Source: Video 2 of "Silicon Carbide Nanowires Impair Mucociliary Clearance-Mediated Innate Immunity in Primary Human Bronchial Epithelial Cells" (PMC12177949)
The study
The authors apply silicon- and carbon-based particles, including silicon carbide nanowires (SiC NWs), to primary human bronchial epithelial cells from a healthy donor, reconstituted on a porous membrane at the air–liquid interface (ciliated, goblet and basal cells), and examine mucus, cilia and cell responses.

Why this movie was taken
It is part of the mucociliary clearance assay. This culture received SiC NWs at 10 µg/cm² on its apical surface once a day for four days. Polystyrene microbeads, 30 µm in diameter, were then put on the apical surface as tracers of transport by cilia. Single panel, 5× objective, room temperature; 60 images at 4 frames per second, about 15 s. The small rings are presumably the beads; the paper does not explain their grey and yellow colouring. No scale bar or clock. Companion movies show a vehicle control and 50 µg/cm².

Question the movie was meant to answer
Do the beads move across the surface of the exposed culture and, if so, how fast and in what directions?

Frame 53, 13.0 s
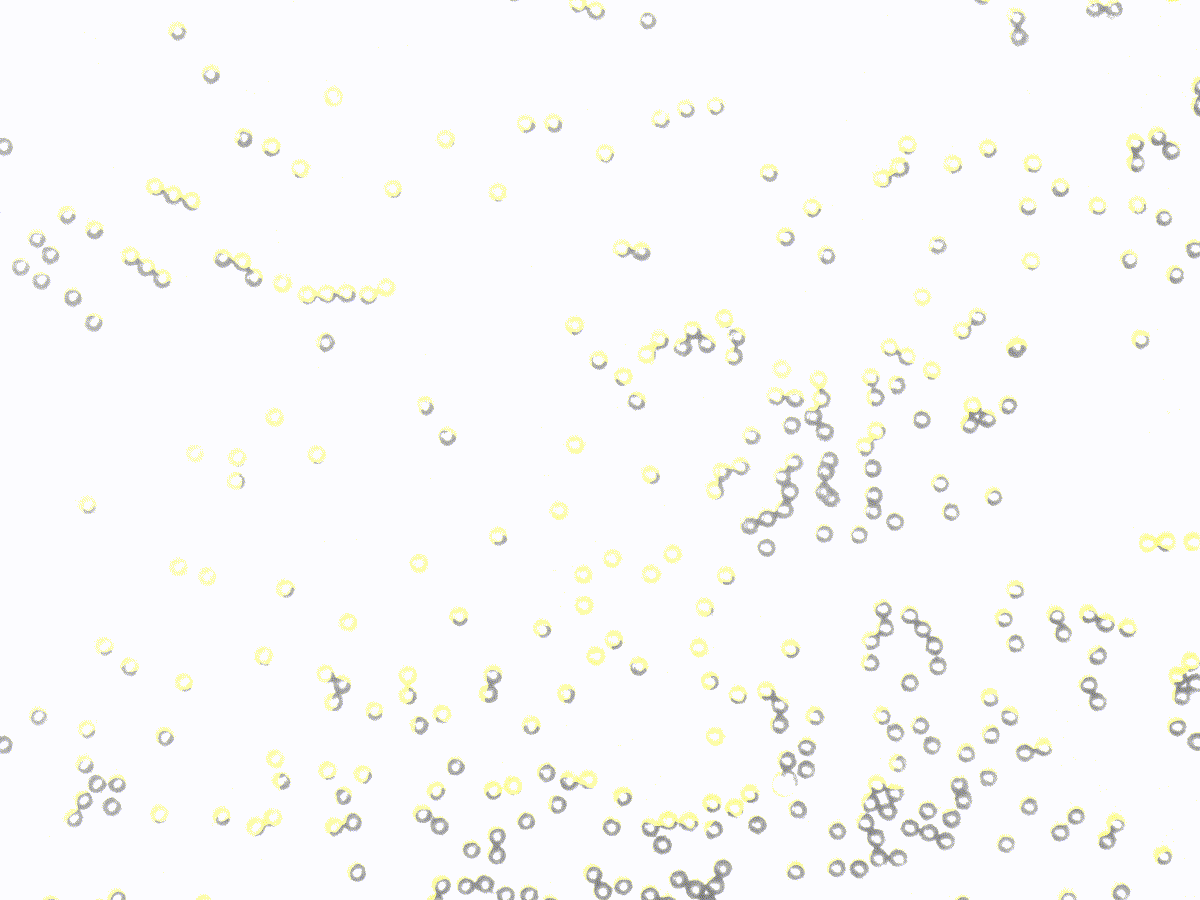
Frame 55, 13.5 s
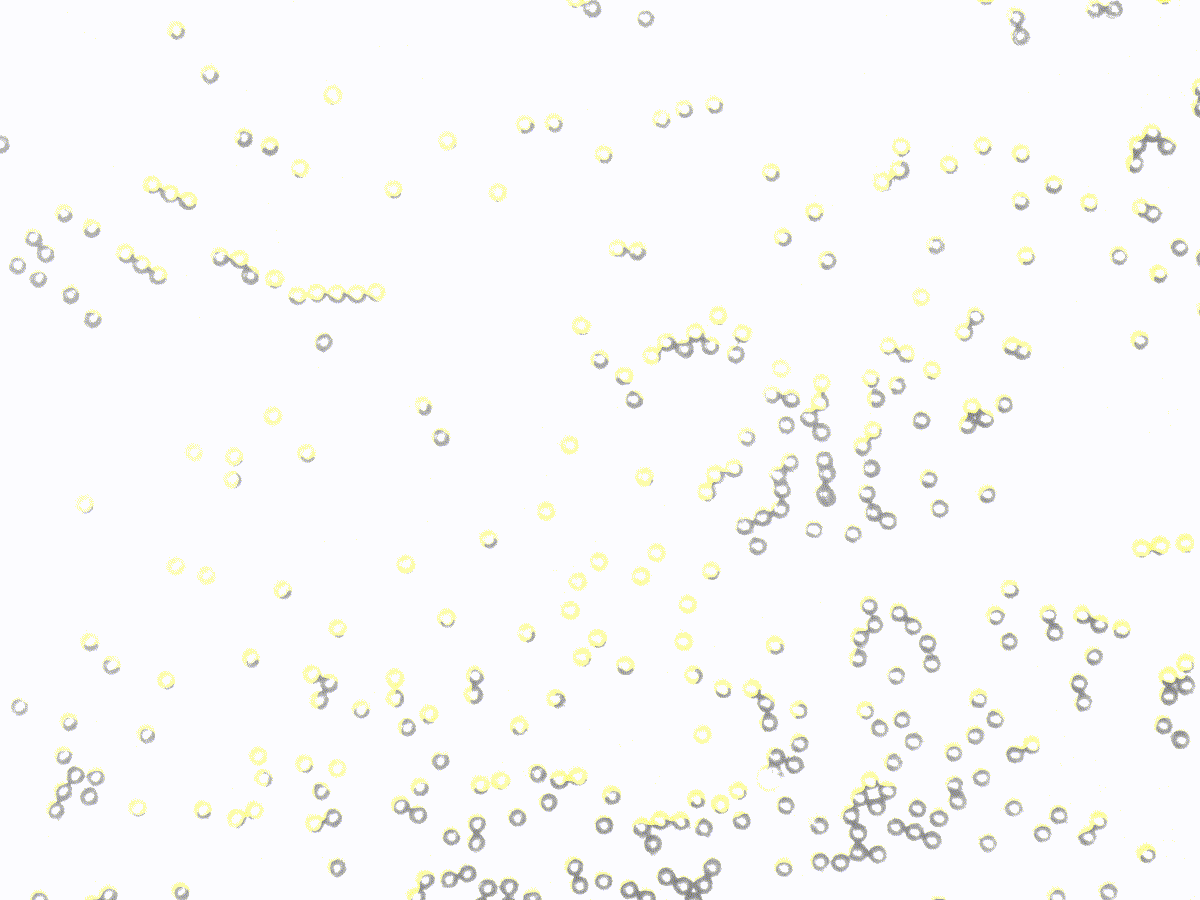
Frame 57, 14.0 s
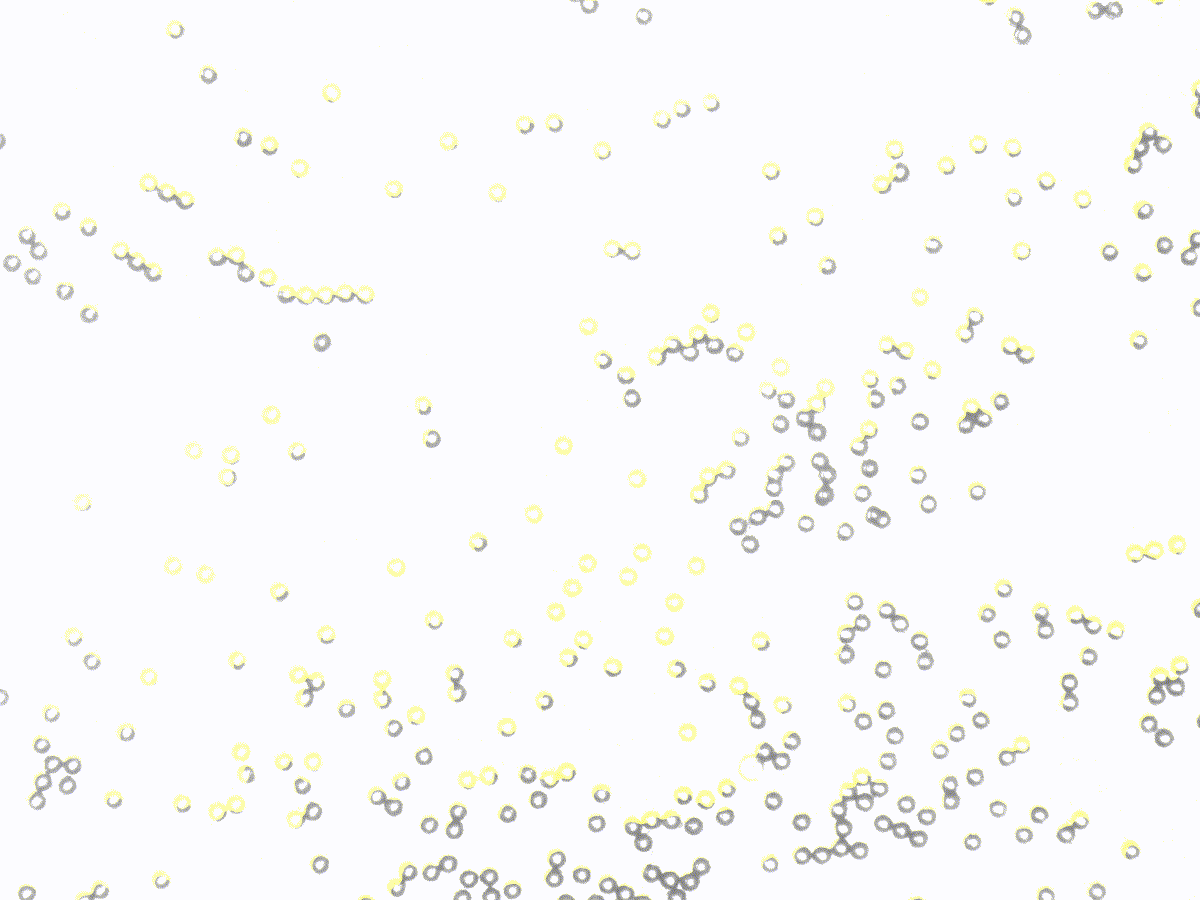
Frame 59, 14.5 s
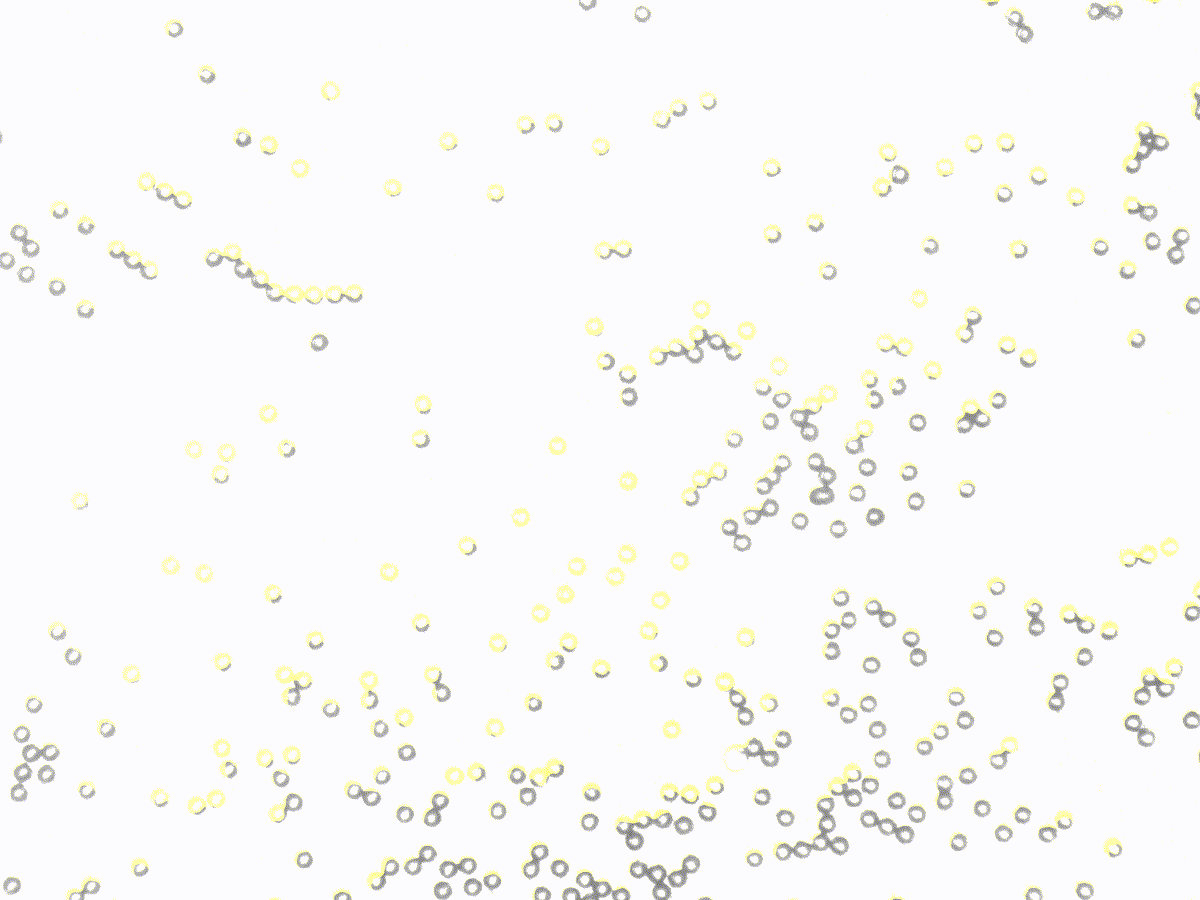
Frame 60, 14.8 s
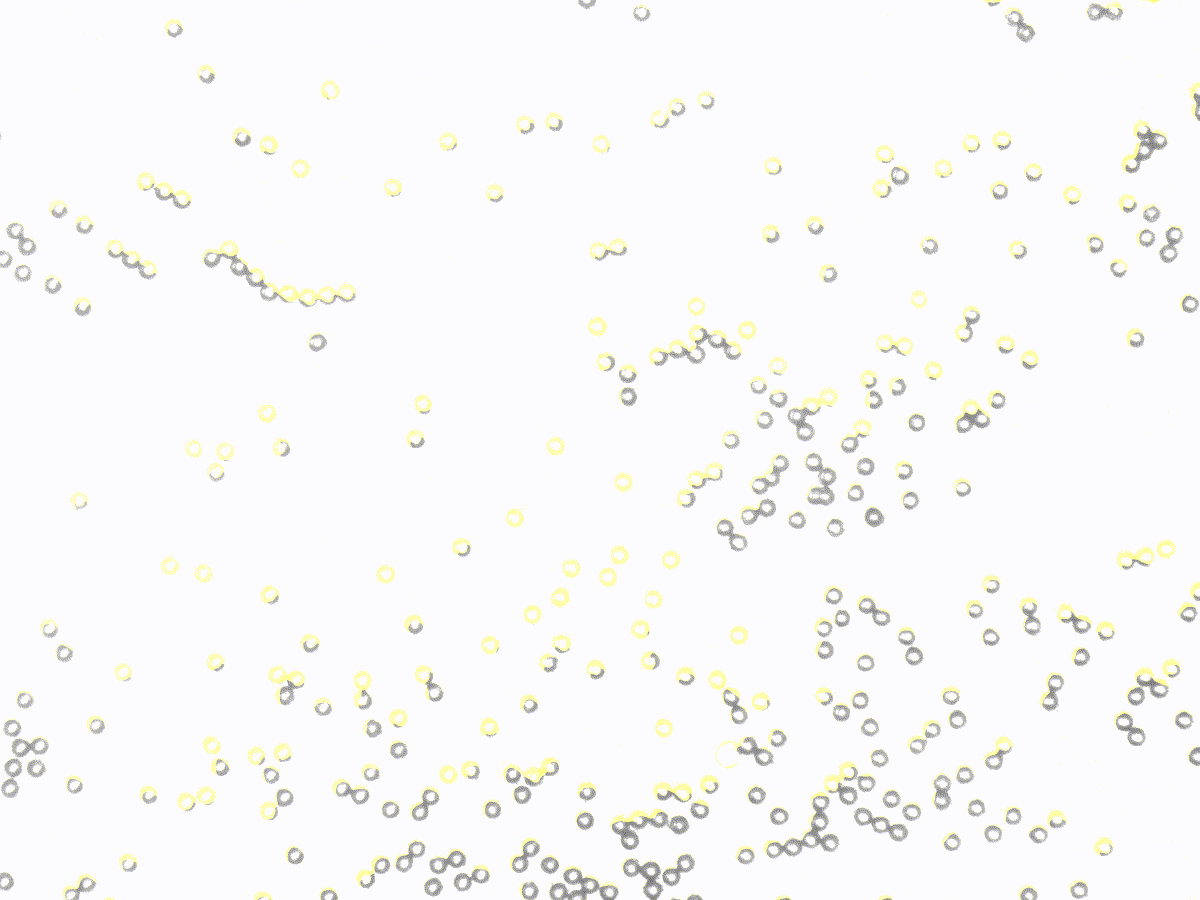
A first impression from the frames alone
Beads cross through each other's projected positions, suggesting counterflow at different depths. Seen in frames: a leftward bead and a rightward bead meet, overlap almost fully and come out on opposite sides. Other pairs overlap and separate from about 4 s on. Established: rigid 30 µm spheres cannot overlap at one level, and airway cilia are only about 7 µm long. Inference: full overlap needs a layer some 60 µm deep, so some tracers report liquid well above the cilia, possibly a recirculation in which an upper return flow opposes the driven layer. The assay's planar bead speed would then mix layers and could misjudge clearance.

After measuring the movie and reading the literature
Tracer beads pass over one another, moving oppositely
In one 15-second clearance movie, 4 of 15 testable bead overlaps were head-on meetings best explained by the beads passing over each other, so the liquid there must be about two beads deep and its layers need not move the same way.

The movie asks whether 30 um beads are carried across a culture exposed to silicon carbide nanowires. The first reader saw two oppositely moving beads overlap and emerge on opposite sides, and inferred deep liquid with counterflow.

The untested part comes first: nothing here measures height, and the delivered bead volume is not given in the paper. Which bead is nearer the cilia, and what drives each, cannot be settled from this file.

The overlap itself is real. The upper-right pair is isolated. One bead creeps right, the other arrives in the leftward stream, and fitted centres close from 20.4 to 2.7 px and reopen to 17.6 px within six frames. A single ring is 18.6 px wide and touching beads sit 18-20 px apart, so the rings are not enlarged halos. Rigid beads that close in projection must lie at different heights. Extrapolated paths miss by 3 and 10 px for crossing, and by 23 and 33 px for turning back; ordinary six-frame extrapolations here miss by less than 16.4 px in 95% of cases. Ring shade points the other way, but shade changes too much along single tracks to mark identity.

Such events are few. Of 21 overlaps, 15 could be tested and 4 were head-on; all four fit crossing better, but two lie in a crowd. Four of the 15 fit crossing worse and two were tied. The presumed control has overlaps but no head-on case in 17 testable; the presumed 50 ug/cm2 movie has near-static overlaps, none testable. Overlap is thus not an exposure effect, and with one movie per condition the absence of head-on cases elsewhere is only suggestive. Opposed neighbours are commoner here, which fits the paper's word nonunidirectional; sideways shear explains much of that.

A deep layer is ordinary. Ten microlitres per day went onto 0.33 cm2, about 300 um per dose before absorption, and a related MucilAir assay used the same bead size in 30 uL. Height-dependent bead speed and modelled vertical vortices are published.

What remains new is narrow: individual beads in this standard assay crossing head-on at different heights. An upper return flow opposing a cilia-driven one is possible but unshown; floating beads, draining or surface-tension flow would serve, and median speed doubles during the movie. The paper plots only mean velocity and draws no layers.

Verdict: sound observation, well-supported local depth, untested recirculation, and a modest caution about the assay. Focus stacks with a measured liquid volume would decide.

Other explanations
1. OPTICAL HALO, one layer: ring 18.6 px, contact peak 18-20 px. About 0.03.
2. TURNING BACK: for it, the left bead stays pale and the right bead dark across the meeting. Against: shade ranges from 4 to 41 and back to 13 along a single track; extrapolation misses by 22.9 and 33.1 px, beyond the 95% error of 16.4 px; overlap to 0.15 bead still needs two heights. About 0.1 for the flagship pair; open for the crowded pairs.
3. SIDEWAYS SHEAR in one layer: real nearby; the leftward stream runs within about 20 px of bead A and shifts upwards in the image into its zone. Explains most opposed neighbours, not simultaneous overlap. About 0.05 for the overlaps.
4. TWO TOUCHING BEADS TUMBLING over each other in vertical shear: not excluded, likely for the slow pairs; still needs two heights.
5. FLOATING beads over submerged ones, draining, evaporation or surface-tension flow: not excluded, about 0.4. Median speed rises from 2.3 to 4.6 px/frame in 15 s, and from 7.7 to 9.3 in the control; changing bead content of the view may contribute.
6. TRACKING ERROR in crowds: explains many false centres and probably some crowded overlaps; not the flagship pair.

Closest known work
NEAREST: PMC6174573 (opened, passages): MucilAir, same 30 um beads delivered in 30 uL; same assay family and deep added liquid; no crossing or layers in the passages read.
PMC11390883 (opened, passages): near-identical bead assay; mean velocity only; saline-treated inserts read 42-44 against 29 um/s untreated at 4 h.
PMC5510807 and PMC5510810 (opened, passages): bead speed depends on height above cilia, falling to zero; no reversal with height found.
PMC4975472 (opened, passages): modelled vertical secondary vortices in airway culture cups.
PMC12779159 (opened, passages): simulated swirls, lifting and reversed flow within about 10 um of patchy cilia.
PMC5799192 (opened, passages): coexisting in-plane swirls.
LEFT AS NEW: only that, within this standard assay, individual 30 um beads are seen to cross head-on at different heights (1 strong and 1 fair isolated case, 2 crowded).

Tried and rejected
Ring shade as identity or depth marker: place and time explain 41%, correlation within a bead 0.68 at 7 frames, but shade swings widely along one track.
Raw list of 119 close pairs: mostly false centres inside touching groups.
Filled-disc detector: 4,472 hits, not specific.
Control pair 92/112 as a clear pass-over: withdrawn, not decisive.
Exposure-specific overlap: rejected, overlap is in all three movies.
Pairs 125/128 and 125/130 as crossings: fit worse than turning back, although they overlap to under 5 px.

